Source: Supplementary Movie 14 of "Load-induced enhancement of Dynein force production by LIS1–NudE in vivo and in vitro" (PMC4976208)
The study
The authors use an optical trap as a controllable obstacle for lipid droplets carried along microtubules by kinesin-1 and dynein in living COS1 cells, and test what the dynein regulators LIS1, NudE/NudEL and dynactin do when a droplet is under load.

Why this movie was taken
It is one of two example movies of cells treated with siRNA against LIS1 (trap measurements were made 48 h after transfection). A stationary trap is placed over one droplet and the droplet is followed. Single-panel, label-free DIC imaging; there is no fluorescent marker. Lipid droplets appear in DIC with a bright side and a dark side. The trapped droplet is probably the one near the centre of the field, by the thin overlaid box; the paper does not explain the box or the small dark marks. The printed clock runs from 13:07:13.48 to 13:08:33.39, about 80 s. The caption gives a 1 µm scale bar, but none is evident in the two frames checked.

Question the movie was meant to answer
In a LIS1-depleted cell, how does a droplet held in a fixed optical trap behave over time?

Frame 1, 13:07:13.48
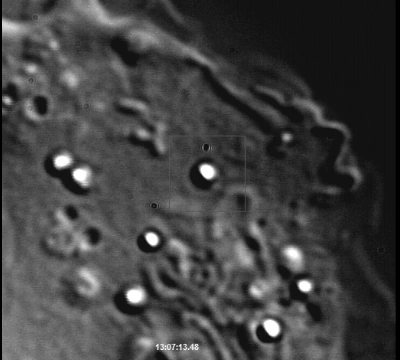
This is the thin margin of a COS1 cell, where lipid droplets serve as cargo for microtubule motors. Each droplet is a neutral-lipid core under a phospholipid monolayer, and its high refractive index gives it strong DIC shading and lets a laser hold it. Microtubules and motors are invisible here. From other work, kinesin-1 generally carries droplets outward toward plus ends, while dynein pulls them inward toward the microtubule-organising centre. A stationary trap acts like a spring: the farther motors drag the droplet from its centre, the harder it pulls back. In other work, LIS1 with NudE/NudEL helps dynein stay attached and keep pulling under load, so depleting LIS1 tests whether dynein can still sustain or adapt its force against an obstacle.

At this moment the cell looks spread and intact, with a folded, probably ruffling edge, several compact droplets, and curved, elongated organelles, probably mitochondria, crowding the cytoplasm below the boxed droplet. That droplet, presumably the trapped one, sits alone in smoother cytoplasm between these organelles and the cell edge, touching no other droplet. A single frame cannot show whether motors are engaged, or whether the droplet is at the trap centre or already displaced; its position now is the reference for later excursions.

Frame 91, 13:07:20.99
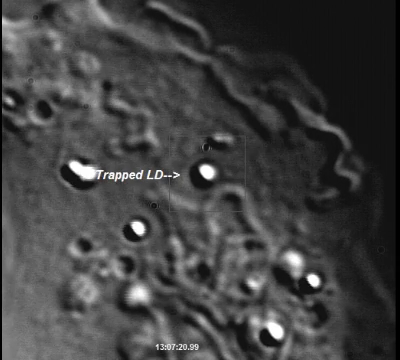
The trapped droplet is pulled briefly toward the cell interior and then falls back. From about 14.7 to 15.0 s it shifts roughly a twentieth of its diameter away from the cell edge, and by 15.3 s it has returned to where it began. The authors label these frames "Minus Attempt", so by their reading dynein engaged, stretched the trap's spring slightly and let go within about half a second. In other work on COS1 cells, droplets that fail to escape drop back to the trap centre quickly, as this one does (PMC6335402). LIS1 depletion would be expected to weaken sustained pulling, but one attempt cannot show that. The label that follows confirms which droplet is trapped, and it then holds almost still while nearby organelles keep moving, so its immobility is not a general arrest of the cytoplasm.

Meanwhile, a small elongated organelle, possibly a mitochondrion, moves inward from near the cell edge in two bouts separated by a pause, ending beside the trapped droplet. This resembles motor transport, perhaps by residual dynein, though cytoplasmic flow could contribute. The untrapped droplet pair turns and shifts, and the nearest single droplet jitters before stepping away, showing how mobile free cargo remains.

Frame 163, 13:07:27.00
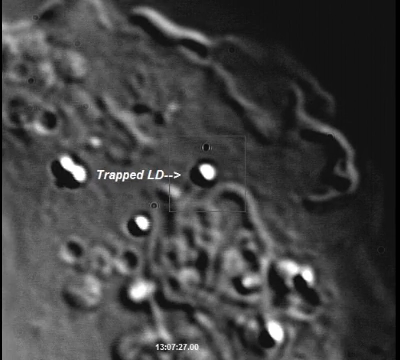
The trapped droplet mostly keeps its place for these 6 s, with one fleeting inward twitch. At about 26.5-26.7 s it moves some 4% of its diameter toward the cell interior and is back by 26.8 s. The authors do not score it, but it looks like a smaller version of the earlier scored pull, so motors may touch the microtubule again without holding on; a knock from passing material is also possible.

The small elongated organelle's stop beside the droplet was only a pause. It lingers for about 3 s, then from about 24.3 s runs more than two droplet widths in 2 s, roughly parallel to the cell edge. A round vesicle nearer the interior runs roughly the opposite way within about 2 s, then stalls. Opposite, intermittent runs over a few seconds argue for motors on microtubules rather than bulk flow, so transport persists in this LIS1-depleted cell, although motor identity is a guess.

The kinked, probable mitochondrion straightens, perhaps through motor tension or microtubule rearrangement. The thin tubule below the trapped droplet also changes, leaving a compact end by the interior side. The free droplet pair swivels back and forth, drifting slightly away from the trap.

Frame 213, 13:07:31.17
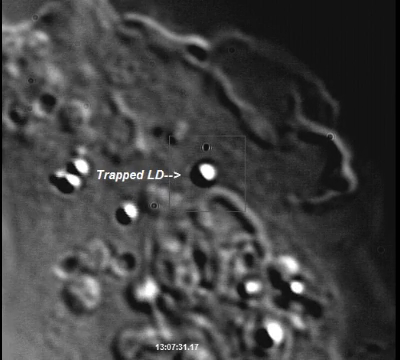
The trapped droplet still makes no visible headway over these 4 s, while untrapped droplets nearby are pushed and pulled about. Holding its place this long, with no lasting displacement, fits motors that are detached or engage too weakly or briefly to move the load. It cannot by itself show that LIS1 loss is the cause.

The nearest free droplet steps toward the cell edge within about a second, then creeps sideways away from the trap. That change of direction and speed could mean a switch of microtubule or brief motor engagement, although contact with moving organelles could also do it. The droplet pair turns through a large angle and its two members become clearly separate lobes, still close together, as if unequal pulls or a loose tether let them pivot.

Just beneath the trapped droplet, the probable mitochondrion opens its hooked end and flattens its arch. The droplet does not follow, so any mechanical coupling between them must be weak compared with the trap.

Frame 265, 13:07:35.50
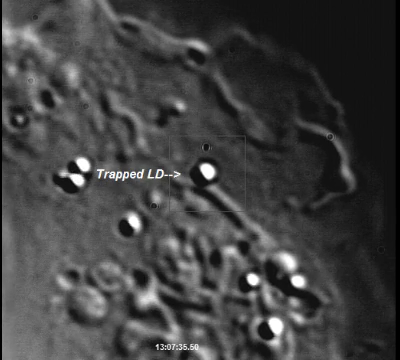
The trapped droplet stays put even as the probable mitochondrion beneath it moves up against its underside. Between about 31.8 and 33.3 s, the mitochondrion loses the rest of its arch and straightens, and it then lies as a nearly straight rod running past the droplet's inner side. Motors pulling its free end along a microtubule could do this, as could relaxation of a bent tubule. The two may overlap at different depths, so apparent contact need not mean attachment. Any push on the droplet is too weak to beat the trap, and no sustained motor pull is visible.

On the interior side, the nearest free droplet shifts about half its diameter away from the trap within roughly 1.5 s, then stalls. Neighbouring vesicles shift much the same way, a small one earlier and the largest later. The shared direction suggests coupling through a moving organelle network, while the staggered timing argues against uniform flow; not every step here need be the droplet's own motors. The droplet pair swivels side by side and then back, consistent with a flexible link.

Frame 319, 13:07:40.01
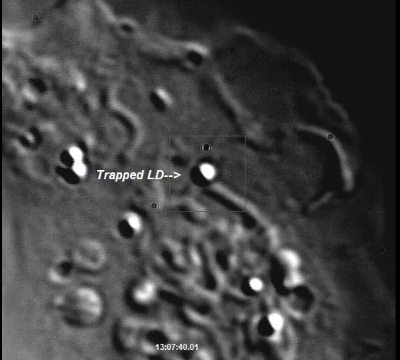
The trapped droplet still makes no net progress, so the trap's hold outlasts another bout of reorganisation around it. The mitochondrion-like rod has drawn its inner end back to the droplet's underside by about 37.8 s, and by the end it bows gently toward the cell edge. Shortening, sliding or a tilt out of focus could explain this; the droplet is not dragged along, arguing against strong coupling. A small vesicle also becomes visible on the droplet's interior side and lingers without displacing it.

Deeper in the cell, a blurred body with a branched outline becomes compact between about 36.2 and 37.8 s. It can be followed back to one of the larger droplets, so the branches were probably tubules crossing a defocused droplet that then cleared it, rather than arms retracting. A ring-like vesicle creeps gradually away from the trap while the nearest free droplet stays nearly still. That free droplet's stall shows that immobility alone cannot reveal a LIS1 defect. The droplet pair pivots in under a second, then largely keeps its new orientation, consistent with a brief unequal pull on linked droplets.

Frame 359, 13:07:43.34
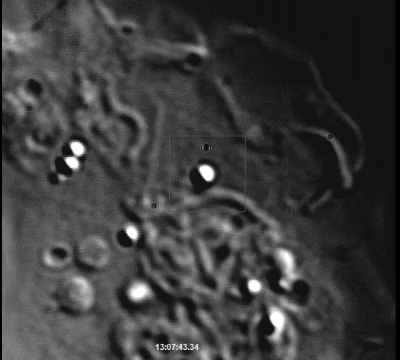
The trapped droplet begins its most prolonged displacement so far. Between 42.2 and 42.7 s it shifts by about a fourteenth of its diameter, mainly toward the cell interior, and it then stays off its rest position to the end of the interval, veering more directly inward. Being held away from the trap centre for more than half a second means something sustains a force on it. Dynein is one candidate, but two neighbours move at the same moment. The probable mitochondrion arches beneath the droplet between 42.2 and 42.8 s and reappears on its interior side, so its earlier apparent shortening was probably partly sliding or defocus. The small vesicle on the interior side stays against the droplet and swings round to its underside by about 43.3 s, suggesting it is attached or pulled along a nearby track. The droplet's own motors and a tug from these organelles cannot be separated here.

A compact organelle, last seen between the droplet and the cell edge, shifts inward within about 0.5 s while fading, and cannot be followed after 41.2 s. A faint, straight line then shows along its route, perhaps a membrane tubule drawn out along a microtubule; loss of focus could also explain the disappearance.

The nearest free droplet creeps deeper, and the droplet pair realigns with a small third body beside it, so free cargo keeps moving in this LIS1-depleted cell.

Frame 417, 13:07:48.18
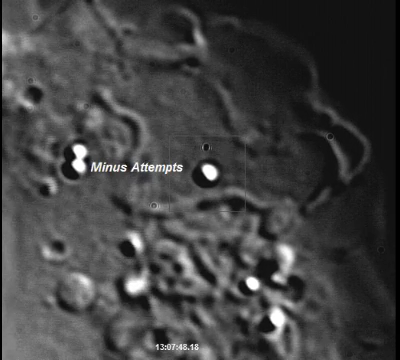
The trapped droplet completes a pull-and-release toward the cell interior, and then is displaced the other way. It is held inward of its rest position until about 45.2 s, reaching roughly a twelfth of its diameter, then snaps back between 45.3 and 45.5 s, in a fraction of the time the pull took. A slow build-up and abrupt return is what a motor working against a spring and then letting go would give. The authors' "Minus Attempts" label appears just as this pull peaks, consistent with dynein.

The droplet then overshoots slightly toward the cell edge and, from about 46.9 s, moves further that way, reaching about a tenth of its diameter by 48.2 s. This runs roughly opposite to the inward pull although the same label persists. A plus-end motor, an oddly oriented microtubule, or the arched mitochondrion flattening away from the droplet's underside could each produce it; microtubule polarity is unseen. LIS1 depletion therefore has not abolished pulling, but the inward pull lasted only about 3 s and did not win.

Deeper in the cell, a round vesicle barely moves until about 45.9 s, then slips between a larger vesicle and a droplet and fades, probably through motor transport and defocus. The small third body separates from the droplet pair, while the pair swivels but stays together, so only those two appear durably linked. The cell-edge folds keep reshaping, consistent with ruffling.

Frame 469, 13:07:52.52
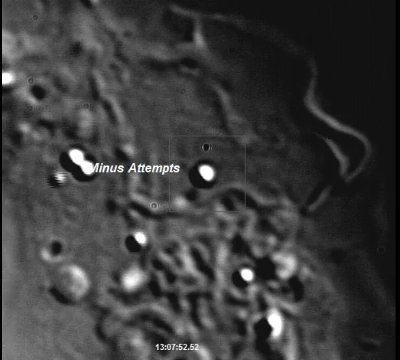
The trapped droplet is released from its displacement toward the cell edge, rests, and starts a new pull inward. The outward displacement grows to about an eighth of its diameter at 49.0 s and collapses within about half a second, over half of it between 49.0 and 49.2 s. That sudden fall is better explained by a motor or tether letting go than by slow drift. From about 50 to 52.2 s the droplet stays near its rest position, so nothing then holds it strongly against the trap. From 52.3 s it moves toward the cell interior, by roughly a twentieth of its diameter at 52.5 s, still under the authors' "Minus Attempts" label, as expected if dynein has re-engaged. So the pulls are intermittent and come in both directions, and none has yet freed the droplet.

Beneath it, the probable mitochondrion no longer reads as one long rod: from about 50.4 s its interior part appears as separate compact bodies, while the arched remainder stays on the cell-edge side. Tilting out of focus or overlapping vesicles could explain this; fission cannot be inferred.

The droplet pair swings from end-on to side-by-side, relative to its first alignment, within about 1.3 s, largely holds for 2 s, then turns further the same way. The small third body edges back toward it, so a loose association remains possible. Free droplets shift only modestly, while the folds at the cell edge smooth out, consistent with ongoing ruffling.

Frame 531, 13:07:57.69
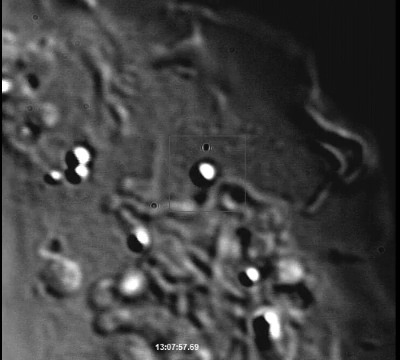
The trapped droplet makes its largest inward pull and fails. It moves steadily toward the cell interior until 53.5 s, about a seventh of its diameter from rest, and then falls all the way back within about 0.2 s. The build-up takes a little over a second. This is the shape expected of dynein stretching the trap until it detaches, and the authors' "Minus Attempts" label ends with it. In other work, droplets that fail to escape fall back to the trap centre at high velocity in the same way (PMC6335402). For scale, a droplet in a control movie of the same study travels four to five times as far during a scored "robust" minus-end try, if magnification is equal; trap strength and droplet may differ, so that is only suggestive of weaker or shorter pulling here. Afterwards the droplet stays near its rest position.

Beneath it, the probable mitochondrion's arch steepens into a hook beside the droplet with hardly any accompanying shift. On the interior side, a rod-like organelle straightens, then by 56.9–57.7 s shows a branch reaching the nearest free droplet. Tubule extension or an overlapping organelle could explain this.

The droplet pair rotates over about 3 s, then largely stops. Its small companion drifts away until about 55.9 s, then returns beside it within a second. A pull by motors or an elastic tether could do this, strengthening the case for a loose, intermittent association.

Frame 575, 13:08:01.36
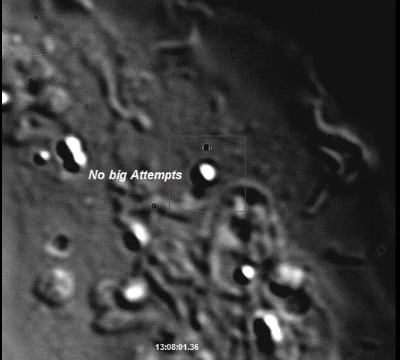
The trapped droplet makes only small, slow shifts, and by 13:08:00.2 the authors label the period "No big Attempts". Between about 59.9 and 60.4 s it edges toward the cell edge by roughly a twentieth of its diameter, then by 61.2 s moves back and slightly past its former position, inward by nearly a tenth. The return takes about 0.8 s, without the snap that ended the earlier pull, so it looks less like a motor letting go. It coincides with a change in the neighbouring probable mitochondrion: over about 2.5 s its outer limb swings from pointing toward the cell edge to running deeper, turning the hook into a rounded arch that clears the droplet. The mitochondrion may have been pressing lightly on the droplet and then eased off, which would mean weak contact rather than none. A small motor pull could look similar. The quiet that follows the earlier bouts fits intermittent engagement, but cannot by itself be attributed to LIS1 loss.

Deeper in the cell, a small body that looked bridged to a large vesicle becomes separate between about 58.9 and 59.5 s; tether loss, fission or defocus could explain this. Another tubule-like organelle extends toward the trap by 59.5 s, then pauses. The free droplet pair rocks and shifts while its companion moves with it, supporting a loose association or shared local motion.

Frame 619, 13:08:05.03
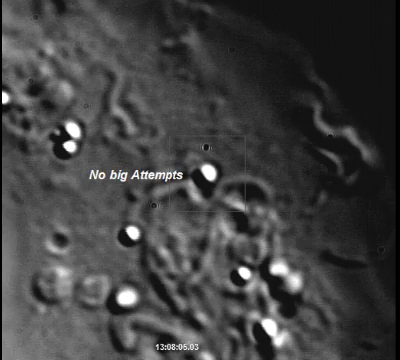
The trapped droplet still makes no clear headway, and the authors' "No big Attempts" label persists, so its motors remain detached or pull too weakly to show. Its surroundings test the trap instead. On the interior side, a mitochondrion-like tubule rises into an arch from about 03.2 s and reaches the droplet's underside by 05.0 s, altering its shading but barely its position. Any push is weak compared with the trap, or the two overlap at different depths.

The nearest free droplet rounds up by about 03.2 s as elongated material beside it withdraws or defocuses, so its earlier stretched look was probably overlap. Deeper in, a ring-like vesicle draws away from another droplet by about 03.9 s, suggesting loose contact rather than firm attachment.

The small companion closes on the free droplet pair within about a second, then stays against it while the pair pivots into two distinct lobes. This strengthens the case for intermittent association, with no evidence of fusion. Cargo mobility thus persists in this LIS1-depleted cell.

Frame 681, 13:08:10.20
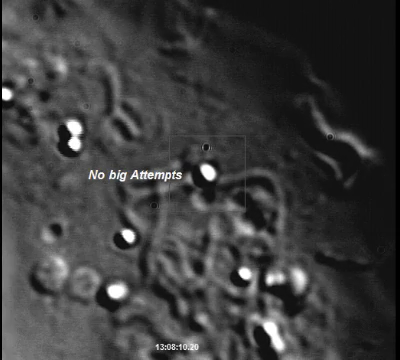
The trap still contains its droplet over another 5 s with no discernible net displacement, and the authors' "No big Attempts" label persists. If dynein engages at all, its pulls are too weak or brief to show. The tubule that had reached the droplet's underside breaks into short pieces there by about 06.9 s, probably by sliding or defocus, and the droplet does not follow.

On the cell-edge side, the probable mitochondrion's arch widens by 06.9–07.5 s, then rounds again with a long limb running deeper, so tension or sliding along microtubules keeps remodelling it. On the interior side, another long tubule becomes distinct by 09.4–10.2 s, through extension or a shift into focus.

The ring-like vesicle, two larger vesicles and the adjacent droplet creep away from the crowded organelles in broadly the same direction, suggesting a mechanically linked cytoplasm as well as individual motor runs. The trapped droplet resists this drift. The droplet pair realigns without separating, but its companion is no longer distinct.

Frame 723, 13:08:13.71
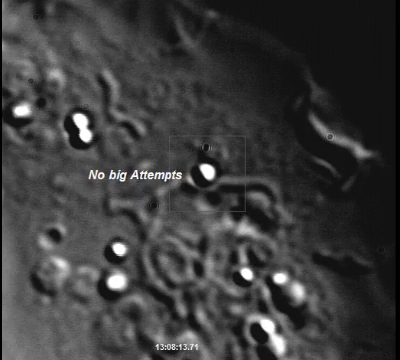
Free droplets in this LIS1-depleted cell still make short, directed movements, while the trapped one shows no net displacement and stays labelled "No big Attempts". The clearest burst is by another droplet deep in the cell. It creeps about half its diameter deeper until about 12.5 s, then changes direction and covers roughly two-thirds of its diameter toward the droplet pair by 13.5 s, most of that in about 0.3 s, before slowing. A sudden turn and speed-up suggests a brief motor run, perhaps on a different microtubule, although the motor's identity is unknown.

The nearest free droplet edges toward the cell margin, then reverses between about 11.4 and 11.9 s and heads deeper. A larger droplet approaches it mostly by 11.9 s, leaving the two almost touching without evidence of fusion. Opposed, staggered motions argue against uniform flow, weakening the shared drift described earlier as an explanation for all these movements.

Beside the trap, the probable mitochondrion's arch flattens early without moving the droplet. On the interior side, a tubule rearranges into a forked shape by 12.5 s, probably through sliding, bending or overlap.

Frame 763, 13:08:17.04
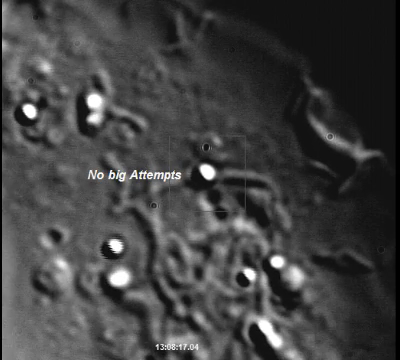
Free droplets in this LIS1-depleted cell keep travelling while the trapped droplet holds its place, still labelled "No big Attempts". The free droplet pair moves roughly one droplet's width toward the cell edge, mostly between about 14.2 and 15.9 s, then slows beside a kinked tubule. It swings one way and partly back as it travels, as if unequal pulls or a flexible link let it roll. Outward motion would fit kinesin-1, but microtubule polarity is unseen and the tubule could also drag or block the pair. A neighbouring droplet shifts a shorter way, largely by 14.9 s, while a vesicle deeper in the cell barely moves, so uniform flow is unlikely.

Beside the trap, the forked tubule rearranges: its arm toward the trapped droplet fades by 17.0 s, while a thin process becomes visible from its other end by 15.9 s. Sliding, extension or a focus change could explain this. The trapped droplet follows none of it.

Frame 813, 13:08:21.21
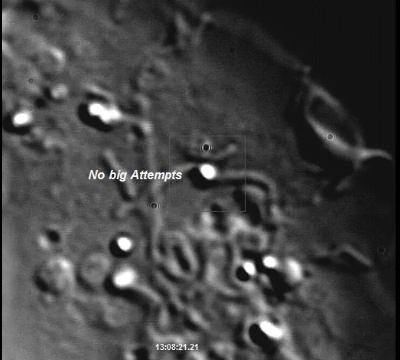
The trapped droplet still makes no discernible net progress, with "No big Attempts" persisting, while the cytoplasm around it continues to carry and reshape membrane. A thin, curved tubule becomes distinct on its cell-edge side by about 19.2 s, through sliding, extension or a shift into focus; the droplet does not respond.

Beside the free droplet pair, a small droplet-like body emerges by 19.2 s, moves away quickly over the next 0.7 s, then slows and fades. It may be the companion lost from view earlier, which would support intermittent association; a brief motor run is probable, its motor unknown. The pair first rocks one way, then reverses, swinging most sharply after 20.6 s to lie in line with the adjacent tubule, as if pulled or tethered there.

That tubule appears continuous with a long, thin process reaching deeper by about 18.5 s. In the forked tubule nearby, one arm becomes a separate-looking rod by 19.9 s, although defocus could mimic detachment.

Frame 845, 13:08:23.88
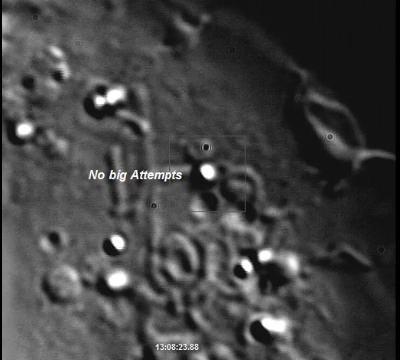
The trap still holds its droplet without visible displacement, under a persisting "No big Attempts" label, even as its membrane neighbours change. The curved tubule on its cell-edge side fades by about 22.2 s, a compact organelle shifts close beneath it, and the probable mitochondrion's arch rounds up, shortening or leaving focus next to the droplet. Nothing drags the droplet along, so any coupling remains weak.

The free droplet pair stays aligned with its tubule until about 22.9 s, then swings away within 0.7 s, separating into two distinct lobes while the tubule keeps its position. The earlier apparent tether must therefore be flexible or transient, if it existed. Deeper in the cell, the faded droplet-like body probably sharpens again by 22.2 s, suggesting it had defocused, then blurs beside a vesicle.

A nearby rod turns gradually until nearly parallel to the long, thin process, perhaps aligning along microtubules. A large vesicle and a neighbouring free droplet approach each other, again arguing against uniform flow.

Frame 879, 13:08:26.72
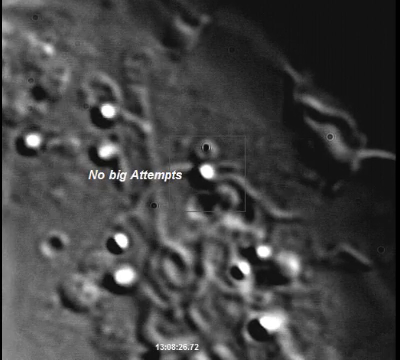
The free droplet pair comes apart, showing that its two members were only reversibly associated. The pair turns in line with the nearby rod by about 24.9 s. Between 25.2 and 25.9 s one droplet leaves, moving roughly a droplet's width along the rod's axis, then slows and stalls beside the rod by 26.2 s. Its partner stays next to the kinked tubule. This corrects my earlier reading of the pair as durably linked. A short motor run on a microtubule alongside the rod would explain the abrupt, directed departure, though the motor is unknown and the rod itself could have pulled the droplet.

The trapped droplet shows no discernible net displacement under "No big Attempts". By about 25.9 s, the probable mitochondrion's arch beside it opens into a long, wavy tubule running away toward the cell margin, without dragging the droplet along. LIS1-depleted cytoplasm can thus still move free droplets, while any pull on the trapped one remains too weak or brief to see.

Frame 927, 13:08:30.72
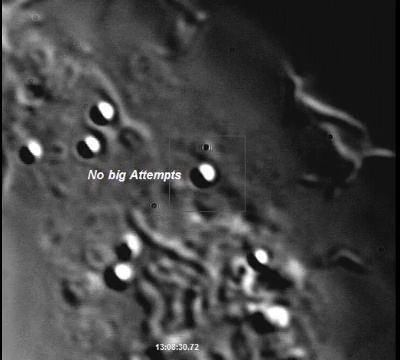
The optical system has most likely shifted to a different depth in the cell, so much of the apparent reorganisation here is not cell behaviour. Little changes until 28.7 s; then, by 29.4 s, droplets across the cell alter their shading together. The arch and wavy tubule beside the trapped droplet vanish, and a long tubule becomes distinct deeper in the cell. Motors would hardly rearrange so many unrelated structures at once. Because the trapped droplet remains well defined while those tubules fade, at least some probably lay at another depth. My earlier reading that its failure to follow them showed weak coupling is therefore less secure.

Laterally, the trapped droplet stays put under "No big Attempts", with no sign of escape. Two free droplets deeper in the cell draw together until they nearly touch by 30.7 s, mostly after the focus change, without evidence of fusion. The droplet that left its partner earlier shifts away from the trap, but the focus change obscures when that began. Both movements could reflect motor pulls or local jostling, so cargo mobility probably continues in this LIS1-depleted cell.

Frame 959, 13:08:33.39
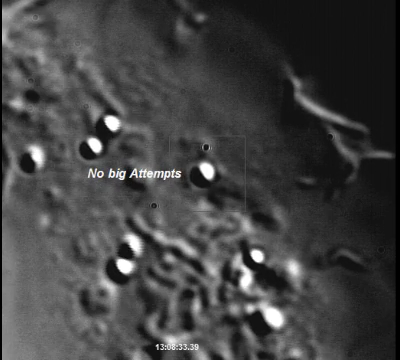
The trapped droplet ends the recording close to where it has been held throughout, with "No big Attempts" still showing, while free cargo keeps rearranging. It drifts toward the cell edge by only about a twentieth of its diameter in the last 1.5 s, too slowly and too slightly to read as a motor pull. Beside the kinked tubule, one free droplet moves about half its diameter deeper and meets a neighbour by about 32.1 s; they then stay in contact as distinct bodies. A motor run or a pull from the tubule could bring them together, and nothing indicates fusion. The other two approaching droplets also close their remaining gap, more gradually. Between these two pairs, a curved tubule becomes distinct, then by 32.6 s only a compact body remains, through retraction or defocus.

Over about 80 s, then, this LIS1-depleted cell shows a few short inward pulls, each ending in a return to rest, one opposite displacement, no escape, and a long quiet period. The inward pulls reach at most about a seventh of the droplet's diameter and last at most about 3 s. The largest came last, so peak displacement did rise, but the longest-lasting came before it, and a handful of attempts with long gaps cannot establish a trend. The pattern fits dynein that still engages but does not sustain pulling or adapt under load. DIC cannot confirm that mechanism, and attributing it to LIS1 loss requires many control cells and force records.

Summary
In this thin COS1 margin, microtubule motors can move lipid droplets, while a stationary optical trap pulls one droplet back toward its centre like a spring. In other work, LIS1 with NudEL lets dynein pull harder and longer at successive attempts under load (PMC6335402).

The trapped droplet makes several short pulls toward the cell interior and returns each time. The first, scored by the authors, peaks at 13:07:15.0 at about a twentieth of its diameter; a smaller unscored twitch follows at 13:07:26.6. A third lasts from 13:07:42.3 to 13:07:45.4 and reaches about a twelfth. The last builds from 13:07:52.3, reaches about a seventh at 13:07:53.5, and collapses within about 0.2 s. Between these two, the droplet is displaced toward the cell edge by up to an eighth of its diameter, ending abruptly after 13:07:49.0. From 13:08:00.2 the label reads "No big Attempts"; apart from one slow shift near 13:08:00–01, the droplet then stays within about a twentieth of a diameter of rest to the end.

Untrapped cargo keeps moving throughout. One droplet jumps about two-thirds of its diameter by 13:08:13.5, the paired droplets move toward the cell edge by 13:08:15.9, and they separate at 13:08:25.2–25.9. Probable mitochondria bend and straighten nearby. A likely focus change near 13:08:29 complicates comparisons of organelle shape, but free droplets continue to rearrange afterwards.

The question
The movie answers this partly. The droplet is repeatedly pulled inward, released and never freed in about 80 s. Slow build-up with abrupt return, clearest at 13:07:52.3–53.7, is what a motor detaching under load would give, and the authors score these periods as minus-end attempts. In a control movie of the same study, a droplet's "robust" minus-end try carries it four to five times as far, if magnification is equal. The pulls do not simply fade: the largest is the last, though it lasts about 1.3 s against about 3 s for the one before. With so few attempts and no force record, a lack of adaptation cannot be proved from this cell. Organelles touching the droplet may add to some displacements, especially at 13:07:42–45. The behaviour fits dynein that engages without sustaining force, but one cell cannot assign this to LIS1 loss.

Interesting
First, two free droplets pivot together for over a minute, then separate at 13:08:25.2–25.9 without visible fusion. The separation is clear; a flexible tether broken by motors is a guess. Labelling droplets, endoplasmic reticulum and microtubules, then pulling pairs apart with a trap, would test it.

Second, the displacement toward the cell edge at 13:07:46.9–49.0 falls within a period scored as minus-end attempts, roughly opposite to the inward pulls before and after it. The reversal is clear; its cause is not. Kinesin, a bent microtubule or the adjacent mitochondrion could produce it. Repeating this with labelled, polarity-mapped microtubules and mitochondria would distinguish these.

Third, free droplets still make abrupt, short runs in this cell, notably at 13:08:12.5–13.5. Motor transport is probable, and LIS1 loss might impair loaded more than unloaded movement; that contrast is speculative, since residual LIS1 or kinesin could contribute. Tracking droplets before and during trapping, in control, depleted and rescued cells, would test it.

